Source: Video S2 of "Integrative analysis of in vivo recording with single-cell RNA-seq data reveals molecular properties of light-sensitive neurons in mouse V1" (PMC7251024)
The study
The authors image calcium in layer 2/3 neurons of the primary visual cortex (V1) of living, lightly anaesthetised adult C57 mice during visual stimulation, patch-clamp single neurons, and sequence the mRNA of individual cells.

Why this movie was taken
It documents the in vivo patch-clamp method on one target cell. The image is the 'red' two-photon channel, shown in grey. It reports Texas Red, a dye in the glass pipette solution that is also ejected from the tip during the approach; cells without dye are seen as dark shadows. White arrowheads, where shown, mark reference cells for locating the target. At the start, a second panel on the right shows the Clampex membrane test: current (pA) against time (ms), with resistance (Rt) and holding current readouts. By the end only the image panel is shown. Printed labels name the steps. Printed clock 00:00:00:00 to 00:04:52:14, about 5 min, read here as h:min:s:frame. Scale bar 20 µm. Whether the target cell is light-sensitive is not stated.

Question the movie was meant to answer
Can a chosen neuron be patched in the living cortex under visual guidance, and what happens to the dye signal and the membrane test during the attempt?

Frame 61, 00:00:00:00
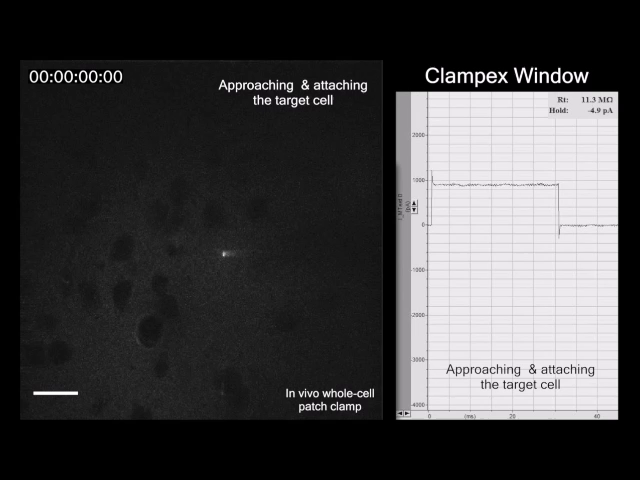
Layer 2/3 of V1 is a living network of neurons and glia packed in a thin, tortuous extracellular space. Each neuron's lipid membrane keeps ions and most charged dyes out, and its channels and pumps set the resting potential. Patch clamping exploits this barrier: a glass tip pressed on the membrane can form a gigaohm seal, and rupturing the patch joins pipette solution to cytoplasm, giving electrical access and, in this study, a route to the cell's mRNA. The experiment probes whether one chosen cell can be taken through these steps in an intact brain.

At present the cells near the pipette still exclude Texas Red. They stand out as dark shadows, many about 10 µm across as expected for somata, against faint dye that has probably spread through the extracellular space; shadows alone do not separate neurons from glia. Dye is concentrated at the pipette tip, which sits roughly 20 µm from the nearest clear shadows. Electrically, no membrane yet blocks the tip: the test pulse drives a square current of about 900 pA, which at 11.3 MΩ implies a step near 10 mV, and holding current is only −4.9 pA. This is an open pipette in tissue fluid, with no seal and no cell contact evident.

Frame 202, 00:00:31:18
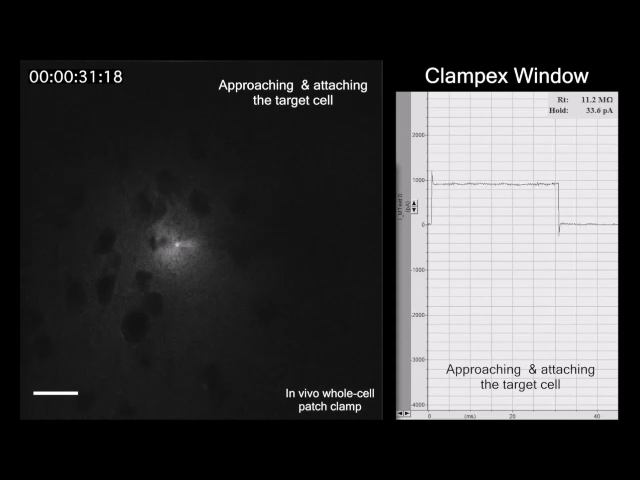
The target's neighbourhood is being flooded with Texas Red as the pipette closes in, yet the membranes still keep the dye out. The tip has advanced about 15 µm relative to the surrounding cells, in several steps, and now lies within several micrometres of a small pair of shadows, probably including the target. Dye around it comes and goes: compact bright clouds appear near 0:04, 0:16, 0:27 and again now, and the earlier ones disperse within a few seconds. Bursts of positive pressure, or uneven outflow from the mouth, probably produce them; in such recordings the pressure also keeps the tip clean. The somata stay dark within each cloud. The pair looks smaller now than at some moments of the approach, which fits a change of focal depth better than cell shrinkage.

Resistance stays between about 11 and 12.6 MΩ (now 11.2), with the test current still about 900 pA, so no membrane yet blocks the tip. The present holding current of +33.6 pA is only a momentary value: readings have scattered between about −30 and +69 pA, and the one just before was −14.6 pA. Without a resistance change, this scatter is more likely electrode or baseline noise than current through a cell.

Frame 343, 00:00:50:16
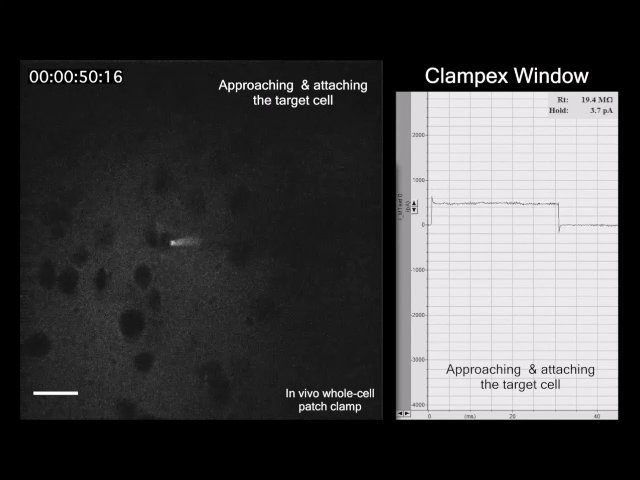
The target cell's membrane is now probably starting to cover the pipette mouth. Resistance stayed near 11 MΩ for roughly the first 12 s, then climbed through 12.6 and 14.2 to 19.4 MΩ, while the test current fell from about 900 to 480 pA. During this rise the tip makes a last forward step of about 2 µm against the edge of the nearer cell of the pair, so contact explains it better than debris alone, though partial clogging could contribute. The lipid bilayer is narrowing the current path, but 19.4 MΩ is far below a gigaohm seal: ions still leak freely around the rim.

Before contact, ejected Texas Red bathed the pair and, from about 0:36 to 0:40, collected brightly along the side of the nearer cell and in the cleft beside its neighbour, outlining both membranes. This cloud faded by 0:41; one last puff at 0:42 was gone by about 0:44, as resistance began to rise. Membrane blockage therefore cannot be the first cause of the fading. Probably outward pressure was lowered; in other two-photon patching it is released once contact is judged good (PMC6532332). Both cells remain dark, so there is no sign of dye entry. Holding current scattered, mostly slightly negative, and ends at 3.7 pA.

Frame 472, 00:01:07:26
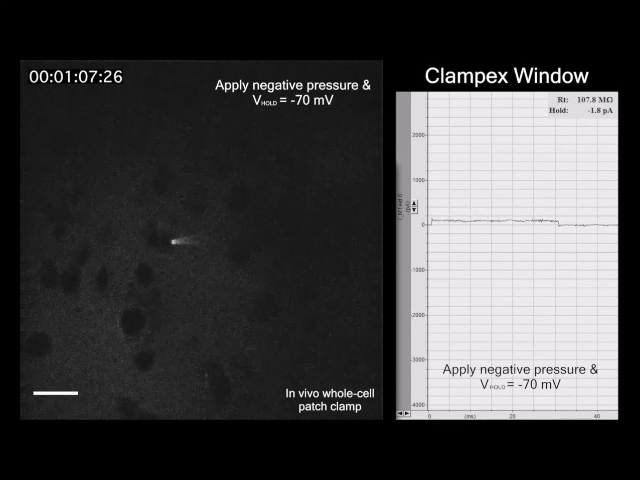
The target cell's membrane is now sealing onto the glass, though not yet tightly. After contact, resistance crept only from 19.4 to 24.0 MΩ over about 9 s, then jumped to 76.6 MΩ within 3 s as the negative-pressure step began, and rose more slowly to 107.8 MΩ. Suction probably draws a patch of bilayer against the rim, where membrane and glass adhere and squeeze out the leak path. The test current has fallen from about 480 to 100 pA, yet a gigaohm seal needs roughly tenfold more resistance.

Holding current is only −1.8 pA. At −70 mV, a leak of 108 MΩ would pass about −650 pA, so the pipette is probably still near 0 mV despite the label.

The target stays dark and the trace shows no large capacitive transients, so break-in is unlikely. Texas Red remains concentrated in the tip while the surrounding tissue grows dimmer, consistent with ejection having stopped and residual dye dispersing.

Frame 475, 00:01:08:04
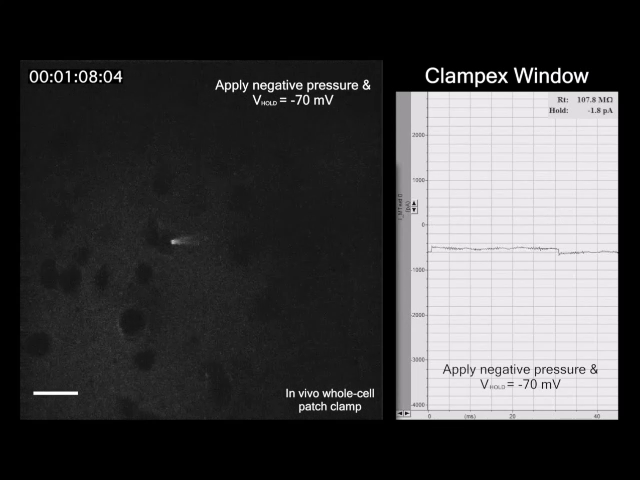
The leaky junction between the target's membrane and the glass now carries a steady inward current, because the −70 mV holding command has evidently just reached the pipette. Within about a third of a second the baseline falls from near 0 to about −600 pA, while the test step stays close to 100 pA. The seal has therefore not changed appreciably: 70 mV across roughly 108 MΩ predicts about −650 pA, so ions leaking around the rim explain most of the shift. This supports the earlier inference that the pipette was still near 0 mV. The printed −1.8 pA has not caught up with the trace.

Rupture or membrane damage could also give inward current, but the unchanged step, lack of large capacitive transients and still-dark target argue against it. In other recordings, negative pipette voltage often helps sealing, and −70 mV lies near typical neuronal rest, avoiding a sudden depolarisation at break-in.

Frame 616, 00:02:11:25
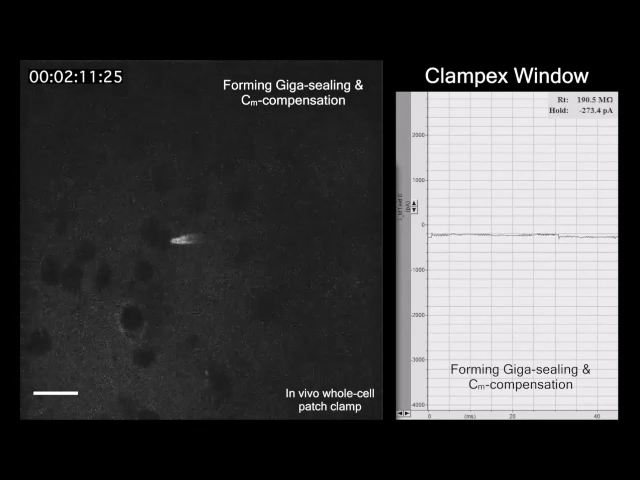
The target's membrane is slowly and unevenly tightening its seal on the glass, but the contact still leaks. The inward holding current starts at −601 pA, once the readout catches up with the −70 mV command, eases to about −445 pA by 1:26, slips back to −529 pA at 1:38, then recovers to −403 pA within about 4 s, −366 at 1:55 and now −273 pA. If most of this is leak driven by 70 mV, seal resistance has roughly doubled, from about 115 to 255 MΩ, with a temporary loosening midway. The test step halves to about 45 pA, which agrees in direction. Printed resistance swings between 110 and 321 MΩ with little trend, so such small steps probably make it noisy. Despite the "giga-sealing" label, no gigaohm seal is reached yet.

After the fast capture under suction, the bilayer is probably creeping along the glass and closing residual leak paths; small movements of the living brain, or changes of suction, could have reopened one near 1:38. Capacitance compensation cancels charging transients but cannot reduce this steady leak. The target remains dark and no large transients appear, so nothing indicates break-in; the pipette and tissue brighten together around 1:55, more likely from detection gain than dye release.

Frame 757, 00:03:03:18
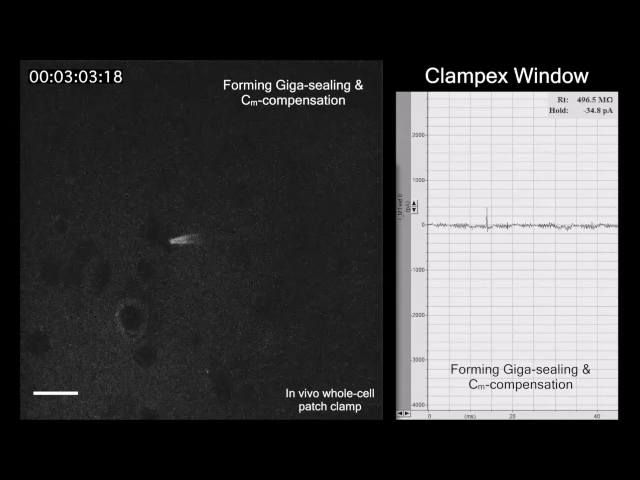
The target's membrane has probably now reached a gigaohm seal, closing the leak around the pipette rim. Inward holding current eases gradually from −273 pA to about −190 at 2:42 and −96 pA at 2:54:16, then snaps to −44 pA by the next sweep, about a quarter of a second later, and ends at −34.8 pA. If −70 mV is still applied and leak dominates, seal resistance jumps from about 0.7 to 1.6 GΩ at that moment and is now about 2 GΩ. The fading test step agrees: 10 mV across 2 GΩ gives only 5 pA, lost in noise, so the erratic printed 496.5 MΩ probably understates the seal. So sudden a step suggests that one last leak path was shut as membrane and glass came close enough to adhere.

At 3:00:04 the quiet trace carries a single fast inward spike of about −600 pA. Two noisy episodes follow, just after it and again now, carrying smaller spikes unrelated to the earlier test-step times, with about 2 s of quiet between them. Action currents from the target are possible, but a noise floor that switches on and off fits interference or amplifier handling at least as well. The target stays dark, with no sign of break-in.

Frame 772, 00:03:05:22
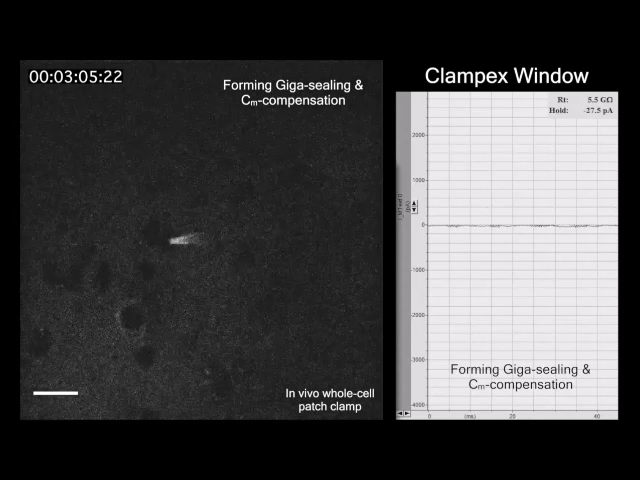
The target's membrane is holding its gigaohm seal, with no clear further tightening over these 2 s. Holding current eases from −34.8 to −27.5 pA within about a third of a second, then varies between about −27 and −36 pA and ends at −27.5 pA. If this is all leak driven by 70 mV, seal resistance is about 2 to 2.5 GΩ, in line with the earlier estimate. The printed 5.5 GΩ is not steady growth, because readings jump between about 0.6 and 5.5 GΩ; a test current of only a few pA is probably swamped by noise.

The trace becomes quiet and the brief spikes vanish within one sweep. A second abrupt end to the noise points to an electrical disturbance or amplifier adjustment more than to firing by the target, though action currents cannot be excluded. The bilayer patch still separates pipette solution from cytoplasm: Texas Red stays in the tip, the target remains dark, and no whole-cell charging transients appear.

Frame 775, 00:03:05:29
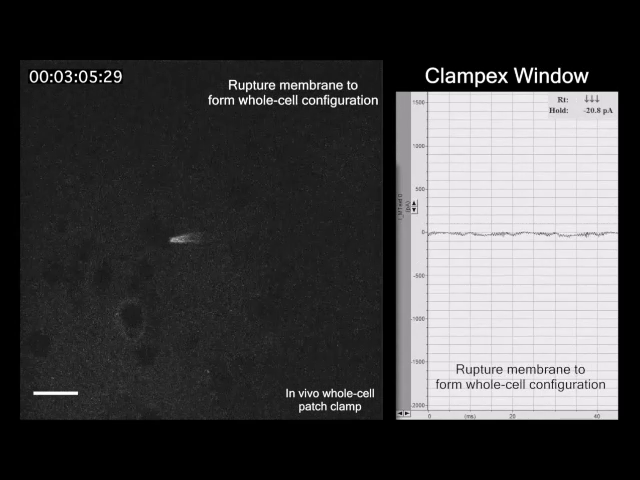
The target's membrane patch is still intact at the start of the rupture step, so the cell is sealed to the pipette but not yet open to it. Holding current is −20.8 pA, slightly less inward than before. If −70 mV still applies and leak dominates, the seal is about 3 GΩ, no looser than the earlier estimate. The trace shows no charging transients at the test step, as expected while the patch isolates the large capacitance of soma and dendrites from the amplifier. The downward arrows replacing Rt probably mean that no valid resistance could be calculated from so small a current, not that resistance collapsed. The trace looks more rippled partly because its current scale is now expanded.

Texas Red remains confined to the tip and the target stays dark. Break-in should bring whole-cell transients and a lower resistance; dye filling the cell would probably follow more slowly, by diffusion.

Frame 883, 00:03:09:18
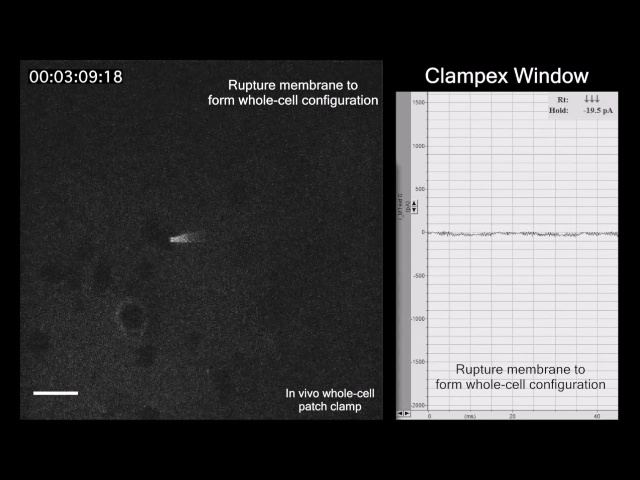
The target's membrane patch has resisted rupture for nearly 4 s, so the cell remains sealed to the pipette but not open to it. Holding current varies between about −19 and −32 pA without a trend and ends at −19.5 pA. At an assumed −70 mV this corresponds to a total resistance of roughly 2 to 4 GΩ, so any suction applied has not visibly broken the seal. The resistance readout alternates between arrows and values from 0.7 to 2 GΩ while the current hardly changes, supporting the earlier view that the arrows mark an unreliable calculation rather than a collapse.

No charging transients appear, and Texas Red still ends sharply at the tip, with the target dark. A bilayer patch held in a narrow glass mouth can withstand considerable tension, so rupture probably needs a stronger or briefer pulse. A neighbouring profile about 40 µm away has a faint dye rim around a dark centre, but the rim built up during the seal, before this step, and is not evidence of break-in.

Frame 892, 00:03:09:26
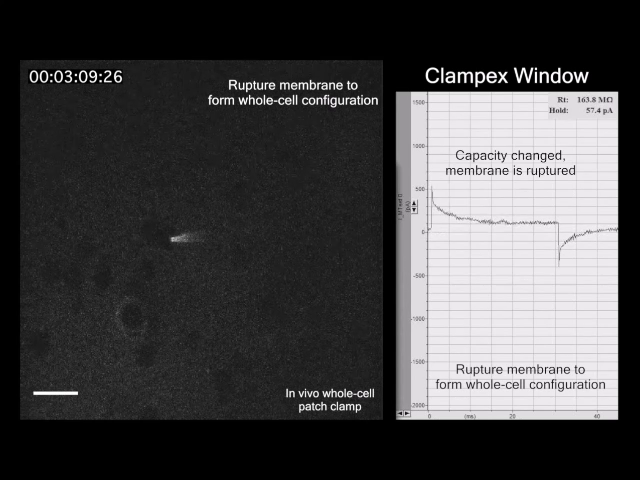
The target's membrane patch has ruptured, joining the pipette solution to the cytoplasm: whole-cell configuration. Within about 0.07 s the flat trace gives way to charging transients at the test step, and resistance reads 163.8 MΩ, now mainly the cell's own membrane plus access. In the first sweep current jumps at about 5 ms, some 4 ms later than in following sweeps, so the patch probably broke during the pulse.

Each transient decays over several milliseconds with fast and slower phases. Its charge suggests roughly 100 pF, far more than a 10 µm soma alone provides, so dendritic membrane probably contributes; with this resistance, a neuron is likelier than a leaky astrocyte.

Holding current turns outward, +57.4 pA. If −70 mV still applies, the cell's zero-current potential is near −79 mV, barring offsets; this would also explain the larger first transient, about 1,130 pA. The target remains dark: ions carry charge at once, while Texas Red must diffuse in.

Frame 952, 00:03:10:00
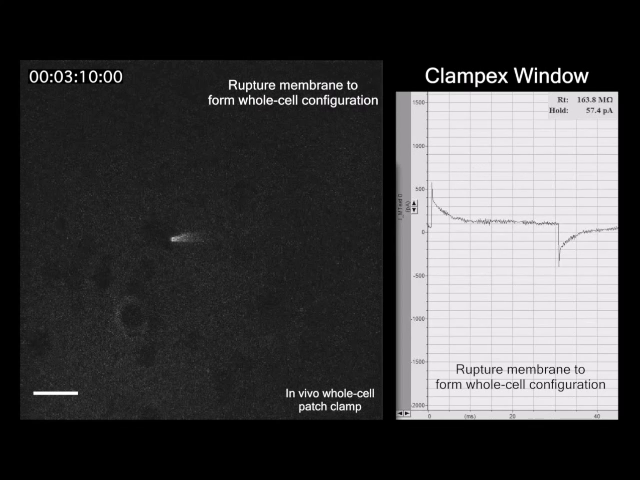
The target cell stays open to the pipette, and its membrane is charged and discharged through the ruptured patch on each test pulse. Only about 0.13 s of recording separates the two sweeps, because the movie holds on the first one.

The current settles about 60-70 pA above baseline, which for a 10 mV step gives roughly 145-165 MΩ and fits the printed 163.8 MΩ. The slow phase begins near 300 pA above baseline, implying an access resistance of perhaps 30–35 MΩ, or less if the faster peak also charges the cell. Most of the total is therefore the cell's own membrane.

Charging is unchanged between the two sweeps: the onset phase decays with a time constant of about 3.4 ms in both, and the offset transient is also alike. The fast peak is slightly taller, about 580 against 530 pA, too small a difference to show any change in the opening. Over this brief time the hole in the patch is probably stable.

The target remains dark: Texas Red has had too little time to diffuse in visibly.

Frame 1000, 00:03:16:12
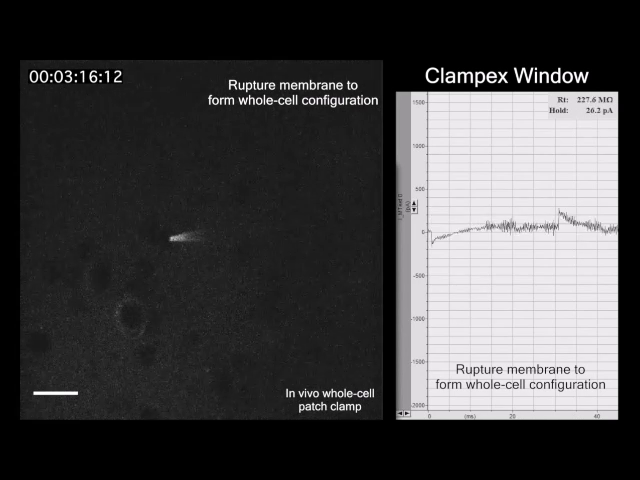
The target cell probably remains open to the pipette, but the way its membrane is charged changes in two stages. First, within about half a second, onset peaks fall from about 580 to below 300 pA while decay slows from 3.4 to about 6 ms, at both step onset and offset, and the sustained step stays near 70 pA. Partial reclosing of the patch would do this, raising access from about 33 to perhaps 50 MΩ without altering the total much; a first adjustment of compensation could too. Then, from about 3:11, the charge itself shrinks and onset peaks fall to 150-170 pA, while the step still measures about 60-70 pA. That fits the amplifier increasingly supplying the charge. Printed resistance jumps between about 160 and 443 MΩ, far more than the traces change, so its calculation is probably disturbed.

In the last sweep the transients are inverted and noise begins about 13 ms in. A passive membrane cannot charge backwards, so overcompensation is the likeliest cause.

Holding current eases from +57.4 to +26.2 pA, apart from one reading of −18.9 pA, showing no growing inward leak; dialysis or offset could contribute. After about 6.5 s, Texas Red still has not visibly filled the dark target, so the dye gives no independent confirmation of break-in yet.

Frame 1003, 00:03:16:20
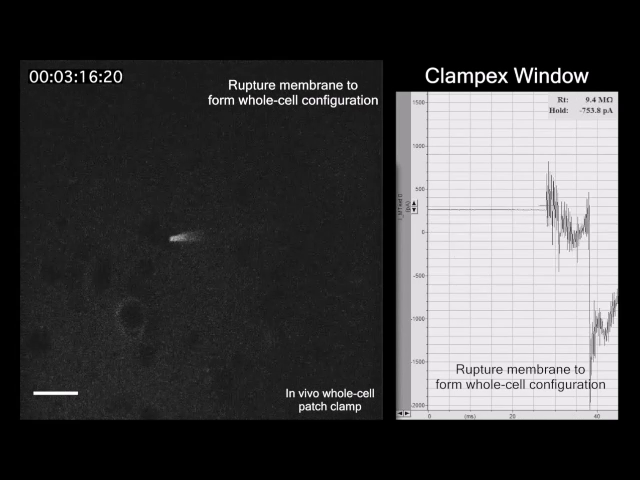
The target's membrane has probably not failed. For this one sweep, within about a quarter of a second, the amplifier appears to have stopped reporting its current faithfully. The trace holds near +260 pA for about 28 ms with almost no noise, which no live membrane, or even an open pipette, would give. It then bursts into noise and plunges to about −2,000 pA near 38 ms, some 7 ms after the previous sweep's step offset. A switching or adjustment of compensation, following the overcompensation inferred earlier, is the likeliest cause.

The printed 9.4 MΩ resembles the bare pipette, but true seal loss with −70 mV still applied would draw about −7,000 pA, not −753.8. The reading instead fits a 10 mV step divided by the roughly 1,000 pA gap between plateau and printed holding current. An unclamped action current could be inward, but should recover within a few milliseconds.

Texas Red still stops at the tip and the target remains dark, with no leakage into tissue.

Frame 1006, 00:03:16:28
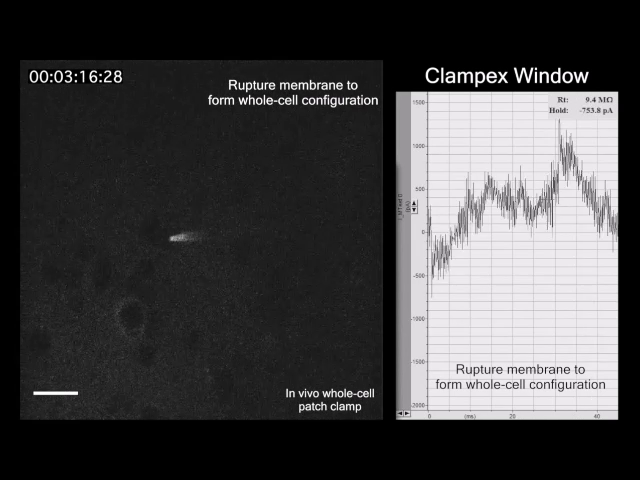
The target's membrane still shows no sign of failure. About a quarter of a second after the plunge toward −2,000 pA, the current averages about 300 pA outward, wandering between roughly −700 and +1,300 pA. A lost seal at −70 mV should leave a large, lasting inward current, so this recovery favours the earlier reading of an electrical disturbance, provided the command is still applied. Printed 9.4 MΩ and −753.8 pA are unchanged and do not describe this sweep.

The current drops near 1 ms and jumps upward near 31 ms, close to the test-step edges, and each deflection relaxes over about 10 ms. These inverted responses support overcompensation: the amplifier probably injects more charge than soma and dendrites need. Heavy noise and broad waves between the edges could include mains hum or ringing; synaptic currents may contribute but cannot be separated.

Texas Red remains confined to the tip and the target stays dark, so neither leakage nor filling is evident.

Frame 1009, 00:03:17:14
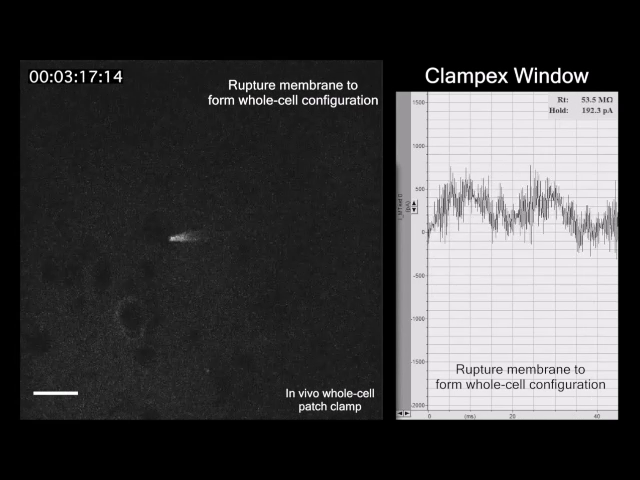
The target cell probably remains intact and patched, but its own currents are now buried under electrical noise. Two broad waves peak near 8 and 28 ms, a spacing of about 20 ms. That matches 50 Hz mains hum better than synaptic input, which would not be expected to repeat so evenly.

The sharp deflections near 1 and 31 ms have gone, so soma and dendrites show no recognisable charging response. Yet current averages about 300 pA through the pulse and only about 70 pA after it, so a rounded test response may still lie under the hum. The previous sweep's humps were also roughly 20 ms apart, so hum may have shaped part of its inverted transients; overcompensation is now less secure as their cause.

The readout updates to 53.5 MΩ and +192.3 pA. A damaged membrane or lost seal should pass inward current if −70 mV still applies, so the outward average argues against failure. The resistance is unreliable, because the hum is larger than the roughly 190 pA step it implies.

Texas Red still ends at the tip beside a dark target, showing neither filling nor leakage.

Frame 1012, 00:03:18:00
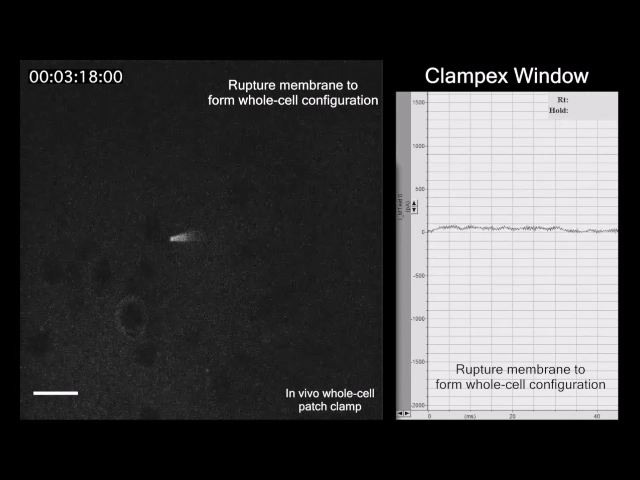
The target cell has come through the disturbance with its membrane and seal apparently intact. The trace is cleared and restarts quietly within about half a second, with the broad waves and heavy noise gone. So abrupt a recovery supports an electrical or amplifier cause, because a torn membrane would be unlikely to restore a low-leak baseline so fast.

The test response is recognisable again: current sits near +15 pA, rises to about +45 to +65 pA during the pulse, and falls back after 31 ms. The sustained step is about 30 pA, roughly half the 60–70 pA seen before the noise. If the step is still 10 mV, total resistance is now near 330 MΩ. A fully resealed patch in the gigaohm range would pass only a few picoamps, so the cell is still open; but access may have partly narrowed, or a changed correction circuit may be shrinking the response. The edges are rounded, without sharp peaks, so compensation is probably now supplying most of the charge for soma and dendrites, perhaps slightly too much.

Rt and holding current are blank. Texas Red still ends at the tip, with no visible filling of the target.

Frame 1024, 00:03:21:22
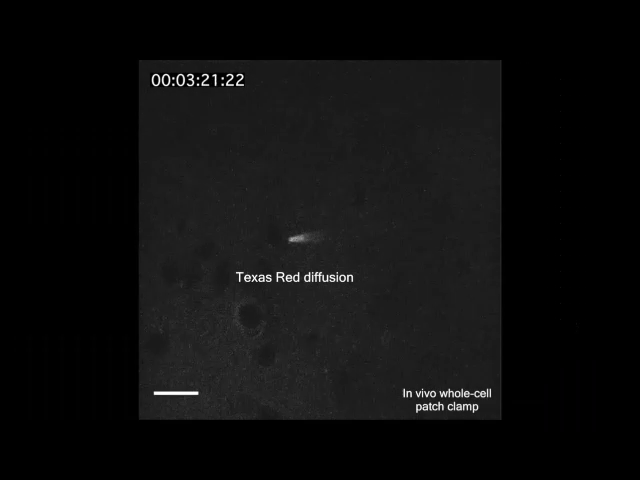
The target cell remains open to the pipette and electrically quiet, and the experiment now waits for Texas Red to diffuse into its cytoplasm. In the last sweeps before the Clampex panel is removed, the test step stays at about 20–30 pA, still less than half its size before the disturbance, and holding current varies only between +24.4 and +36.0 pA. Resistance reads 199.8, 431.2, 910.2, then 210.1 MΩ; because the sweeps look alike, this scatter is probably noise rather than repeated resealing. The smaller step itself persists, so narrower access or altered compensation remains possible. The sustained quiet supports the earlier view that the disturbance was electrical.

About 12 s after rupture, dye still ends sharply at the tip and the target is not yet brighter than the tissue. This is not evidence against break-in. In other cells, dye loading slows with access resistance and cell volume; at the roughly 30 MΩ estimated earlier, or more if access has narrowed, a dye of several hundred daltons probably needs a minute or more, longer if dendrites drain it. Without the trace, visible filling becomes the remaining test of open access.

